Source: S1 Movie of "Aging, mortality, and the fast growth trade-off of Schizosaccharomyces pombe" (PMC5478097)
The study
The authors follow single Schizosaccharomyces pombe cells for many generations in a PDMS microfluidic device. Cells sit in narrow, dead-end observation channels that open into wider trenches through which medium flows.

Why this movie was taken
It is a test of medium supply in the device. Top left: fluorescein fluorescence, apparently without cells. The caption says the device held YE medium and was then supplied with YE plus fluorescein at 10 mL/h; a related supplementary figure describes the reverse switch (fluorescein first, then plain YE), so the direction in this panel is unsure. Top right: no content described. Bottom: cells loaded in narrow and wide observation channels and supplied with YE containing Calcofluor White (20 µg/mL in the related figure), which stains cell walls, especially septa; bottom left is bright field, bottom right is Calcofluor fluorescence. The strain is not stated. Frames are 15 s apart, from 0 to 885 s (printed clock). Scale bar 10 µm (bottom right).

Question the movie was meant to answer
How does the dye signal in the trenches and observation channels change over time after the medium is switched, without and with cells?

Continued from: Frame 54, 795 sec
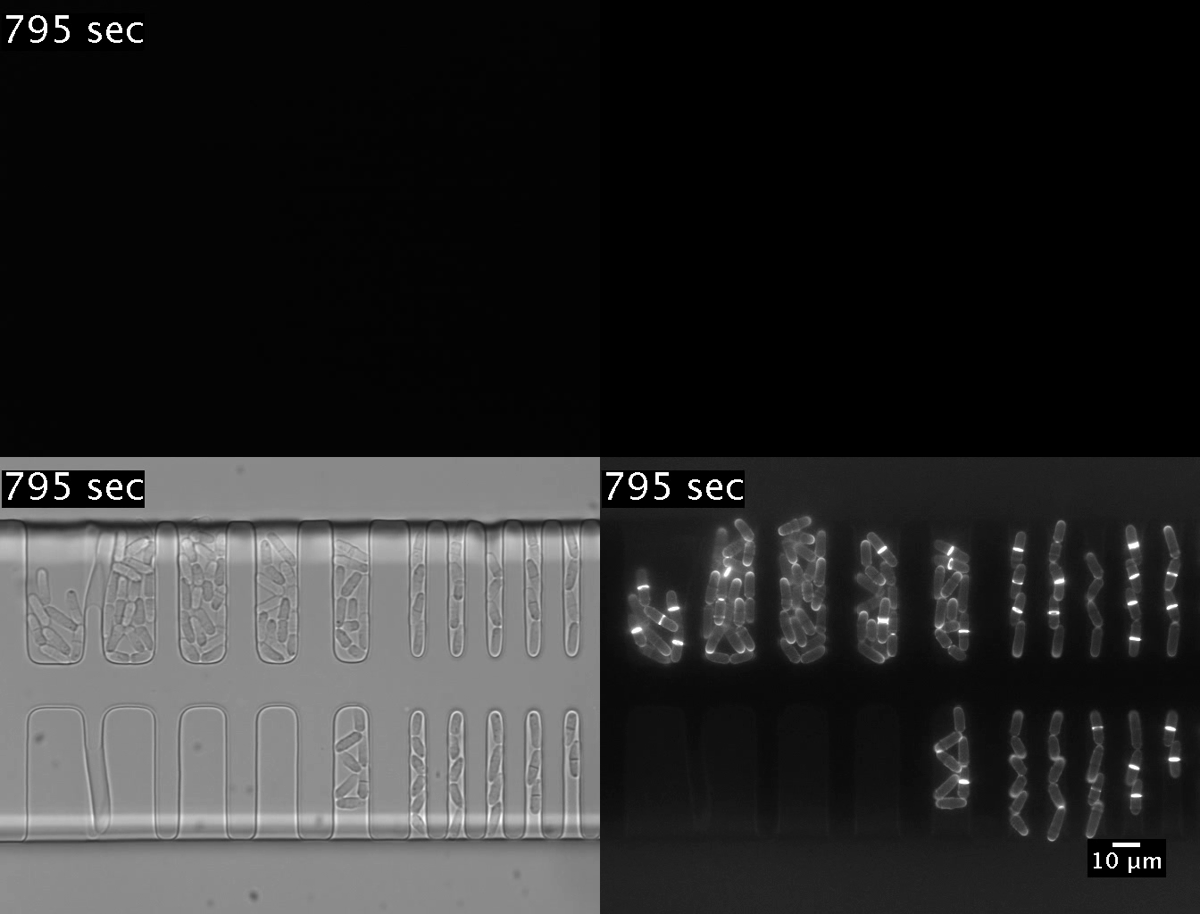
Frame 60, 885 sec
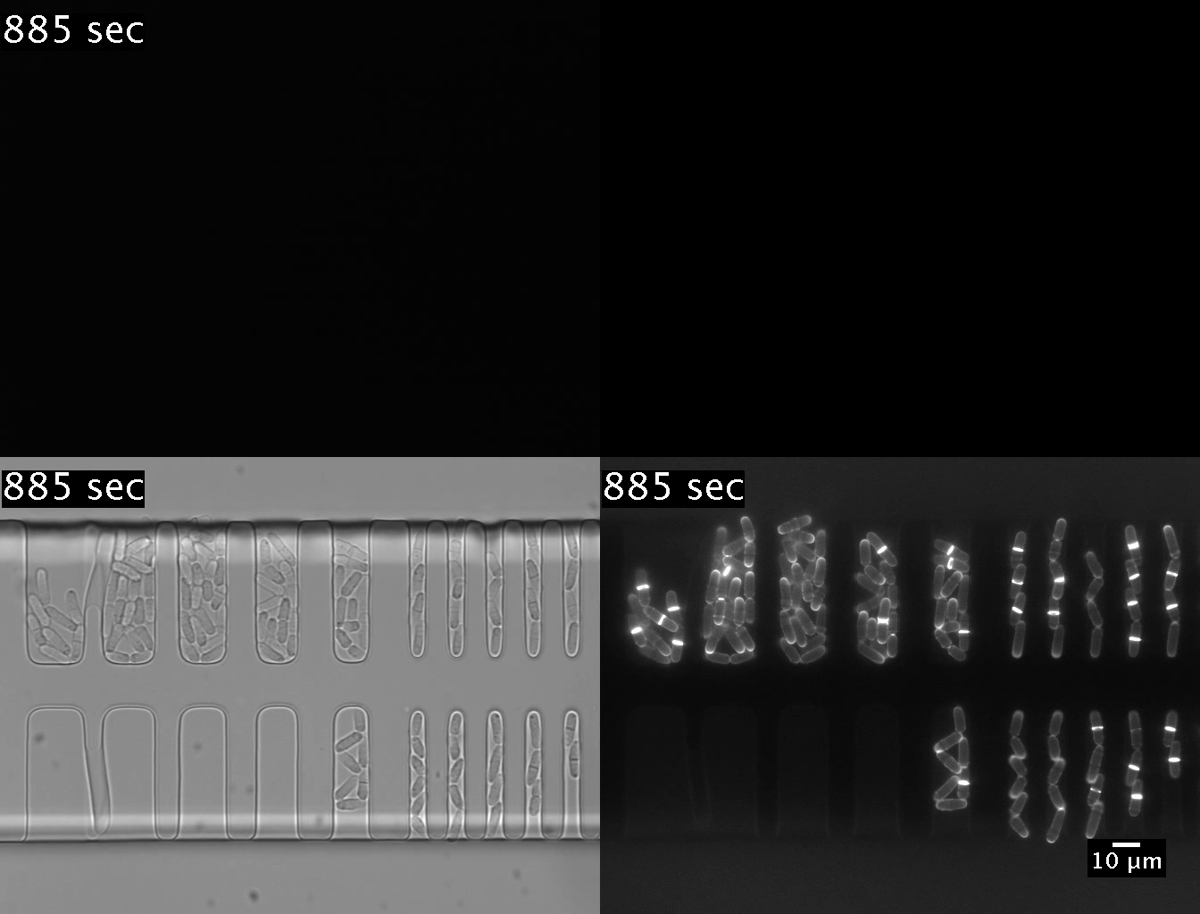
The yeast end the movie dividing under near-steady Calcofluor supply: side walls gain only about 6% from 795 to 885 s, and the free-dye glow in the trench is almost flat, so most accessible wall sites are probably close to balance with the dye around them. Septa remain the strongest binding sites, and many cells keep brighter end caps.

A fourth cell begins to separate. The septum nearest the mouth in the fourth lower narrow channel thickens between 840 and 855 s as its dark line fades, and by 885 s the cell is slightly kinked there. The earlier thickened septum in the fourth upper wide channel now shows a waist and a pale gap between its daughters, and the one in the fourth upper narrow channel a pale gap, so separation is well supported although the pairs still touch. In the innermost cell of the fourth lower narrow channel, a new faint cross-line appears from about 825 s, probably another young septum.

Several files have lengthened by about 1–3 µm since 435 s, so cells in closed channels keep growing. No further cells are swept away.

Overall, both dyes took minutes to change, mostly because of exchange upstream and in the trench, while cells in the channels added only about 10–20 s. Diffusion through the gaps therefore supplies the innermost cells quickly compared with a division cycle of hours. The dye shows access, though, and does not measure how fast packed cells consume nutrients.

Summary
Fission yeast in dead-end channels depend on two transport steps: flow brings new medium to the trench, then diffusion probably carries it through the gaps between cells. Without cells, fluorescein faded modestly over the first minute and fell below half its 120 s level by 195 s. It was nearly gone by 315 s, with channels dimming alongside trenches.

In the loaded device, walls showed no Calcofluor signal until a faint trace at about 255 s, at the mouths of both rows. Staining rose abruptly between 375 and 390 s and strengthened through 435 s. Side walls then gained a further 60–80% as free dye also crept up to about 675 s, and nearly levelled off by 885 s. Innermost cells lagged those at the mouths by about 10–20 s, in narrow files as much as in dense packs. Septa stained most strongly.

The cells kept dividing. New cross-lines, several with bright edges, became septal bands at staggered times. Four septa thickened abruptly (480–495, 690–705, 750–765 and 840–855 s) as their dark septal lines faded or bowed, so daughters were probably starting to separate, though pairs stayed in contact. Several files lengthened by about 1–3 µm after 435 s. Flow removed cells at the mouths, mainly before 330 s and again at 735–750 s, while deeper cells largely stayed.

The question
The movie largely answers it. Without cells, fluorescein declines gradually over about five minutes in trenches and channels together (0–315 s), supporting washout and showing no channel lag at 15 s sampling. With cells, Calcofluor arrives after a long wait, rises mainly between 375 and 435 s, and reaches closed ends everywhere. The empty channels of the same device offer a fairer comparison than fluorescein: their free dye rises almost with the trench, whereas the innermost walls reach half their 435 s staining about 10–20 s after walls at the mouths. The slow step is therefore probably upstream and trench exchange.

Limits remain. Wall staining combines dye delivery with binding, so the lag is not purely a diffusion delay. Bound signal cannot give free concentration, and access does not measure nutrient depletion by packed cells.

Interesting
1. Four septa broaden within about 15–30 s, with notches, curved ends or pale gaps in bright field; one cell jumps about 2 µm and one static file gains about 0.5 µm. This fits daughter separation, when septum digestion lets turgor push out the new ends. Confidence: moderate to high. Test: image faster in three dimensions, and compare mutants lacking the septum-digesting glucanases Eng1 or Agn1.

2. New septa appear at different times under one dye supply, some as rings with bright edges, including in cells at closed ends. Cells there probably continue dividing. A related brightener, Blankophor, lengthens the wait before ring constriction from about 10 to 22 min without slowing constriction itself (PMC7661037), so the dye could be altering the process it reveals. Confidence: moderate to high for new septa, low for a dye effect. Test: label the actomyosin ring and vary the dye dose.

3. Flow removes projecting cells, and in the last lower narrow channel four outer cells leave together after creeping outward for minutes. Growth from behind, drag from flow and contact between neighbours may together decide which cells remain, which could bias long-term lineages. Confidence: high for loss, low for mechanism. Test: vary flow rate and compare separation-defective strains.

